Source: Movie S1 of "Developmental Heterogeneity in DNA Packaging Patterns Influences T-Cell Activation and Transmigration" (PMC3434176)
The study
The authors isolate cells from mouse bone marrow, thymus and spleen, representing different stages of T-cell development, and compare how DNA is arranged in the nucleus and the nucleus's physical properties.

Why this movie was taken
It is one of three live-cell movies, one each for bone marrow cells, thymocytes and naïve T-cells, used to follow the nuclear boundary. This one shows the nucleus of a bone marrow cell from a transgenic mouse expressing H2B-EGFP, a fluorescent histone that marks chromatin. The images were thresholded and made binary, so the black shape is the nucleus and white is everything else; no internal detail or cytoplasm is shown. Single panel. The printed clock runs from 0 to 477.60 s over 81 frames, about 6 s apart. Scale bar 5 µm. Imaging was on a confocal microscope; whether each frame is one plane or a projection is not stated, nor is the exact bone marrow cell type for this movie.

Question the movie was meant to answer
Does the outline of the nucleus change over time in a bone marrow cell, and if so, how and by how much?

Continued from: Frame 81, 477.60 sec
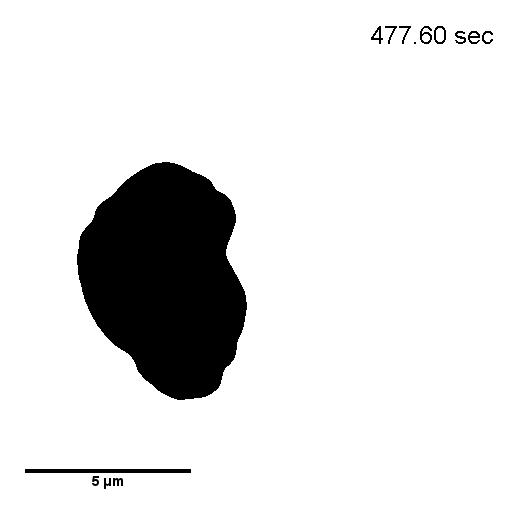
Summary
A nucleus holds its shape through its chromatin, which resists small deformations, and its lamina, which stiffens it at larger ones (PMC5973264). LINC complexes carry actin and microtubule forces to both. This bone marrow nucleus changed shape in three phases. For about the first three minutes it bent quickly and also travelled back and forth. It began elongated, about 7 by 4.8 µm. Its lower flank pushed out from 12 s into a knob, which tapered by 66 s and was absorbed by 90 s. The nucleus then rounded, to about 6.0 by 5.5 µm at 131 s. A second protrusion grew from about 149 s and was largely absorbed by 203 s. The same flank began to extend again from about 209-215 s, and this third protrusion lasted to the end. From about 240 to 454 s the nucleus stayed nearly in place and changed slowly, elongating across its original axis while a dip on its upper flank deepened into a fold. After 454 s it changed fast again, leaving a kidney shape about 5.1 by 7.2 µm. Outline area was not constant: it fell about 12% between 42 and 84 s, recovered by about 180 s, held near 28 µm² for over three minutes, then lost about 8% by 472 s and partly recovered. Such quick, reversible changes suggest that the imaged section changed, by roll or chromatin moving out of plane, more than that volume did. Changing cytoskeletal forces on a deformable nucleus probably explain much of the rest, but neither force nor stiffness was measured.

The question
Yes, the outline changes irregularly throughout, but not at a constant pace. Averaged around the boundary, it moves about 0.06 µm per six-second frame in the first three minutes, 0.03 µm in the slow phase, and 0.1 µm in the last 24 s. In the fast phases the most mobile segment typically moves 0.1-0.35 µm per frame. Protrusions, notches and folds last from one frame to minutes. The original long axis shortens from about 7 to 5.1 µm, while the width across it grows from 4.8 to 7.2 µm. Frames at 0, 66, 131, 293 and 478 s show this best.

The movie answers "does it change" clearly for this one cell, and "how and by how much" partly. A binary outline cannot separate true deformation from roll or focus change, or show the forces. In the study's companion movies, over the same first eight minutes, the distance from centre to boundary varies by about 0.23 µm (standard deviation) in this nucleus, 0.17 µm in the thymus cell and 0.02 µm in the naïve T-cell, whose nucleus stays nearly round with no dent deeper than about 0.1 µm. That is one nucleus each, so it shows a contrast but no spread. The naïve T-cell's frame-to-frame change, about 0.03 µm, equals this nucleus's slow phase, so single-frame flickers there may be measurement noise.

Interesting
1. Three protrusions form at about the same place on the lower flank, within roughly 15° as seen from the nuclear centre, and the third may be regrowth of the second, which never vanished fully. This could mark a compliant lamina patch or a recurrent cytoskeletal load. I am fairly sure of the recurrence but unsure of the cause, since roll could shift the site. Imaging lamin B1 with labelled actin or microtubules in 3D, then perturbing each filament system, would test it.

2. The first two protrusions are absorbed, but the third persists for over four minutes, alongside the fold. It lasts while the nucleus hardly travels, whereas the earlier ones came and went while it was moving. Deformation may shift from elastic recoil to slower chromatin rearrangement, or the load may simply last longer, for example as the cell stops moving. Confidence is low. Micropipette aspiration held for different times, with H2B tracked inside, and imaging the cell outline together with the nucleus would help.

3. The upper-flank fold grows from a shallow dip present since about 220 s and nearly doubles in depth, from 0.3 to almost 0.6 µm, within about 20 s. A centrosome or filament bundle may press there, or the cell may belong to a lineage with indented nuclei. The fold is clear; its cause is a guess, and the simultaneous area loss means a change of section could exaggerate it. A centrosome label, brief nocodazole treatment, lineage markers and 3D imaging would distinguish these.

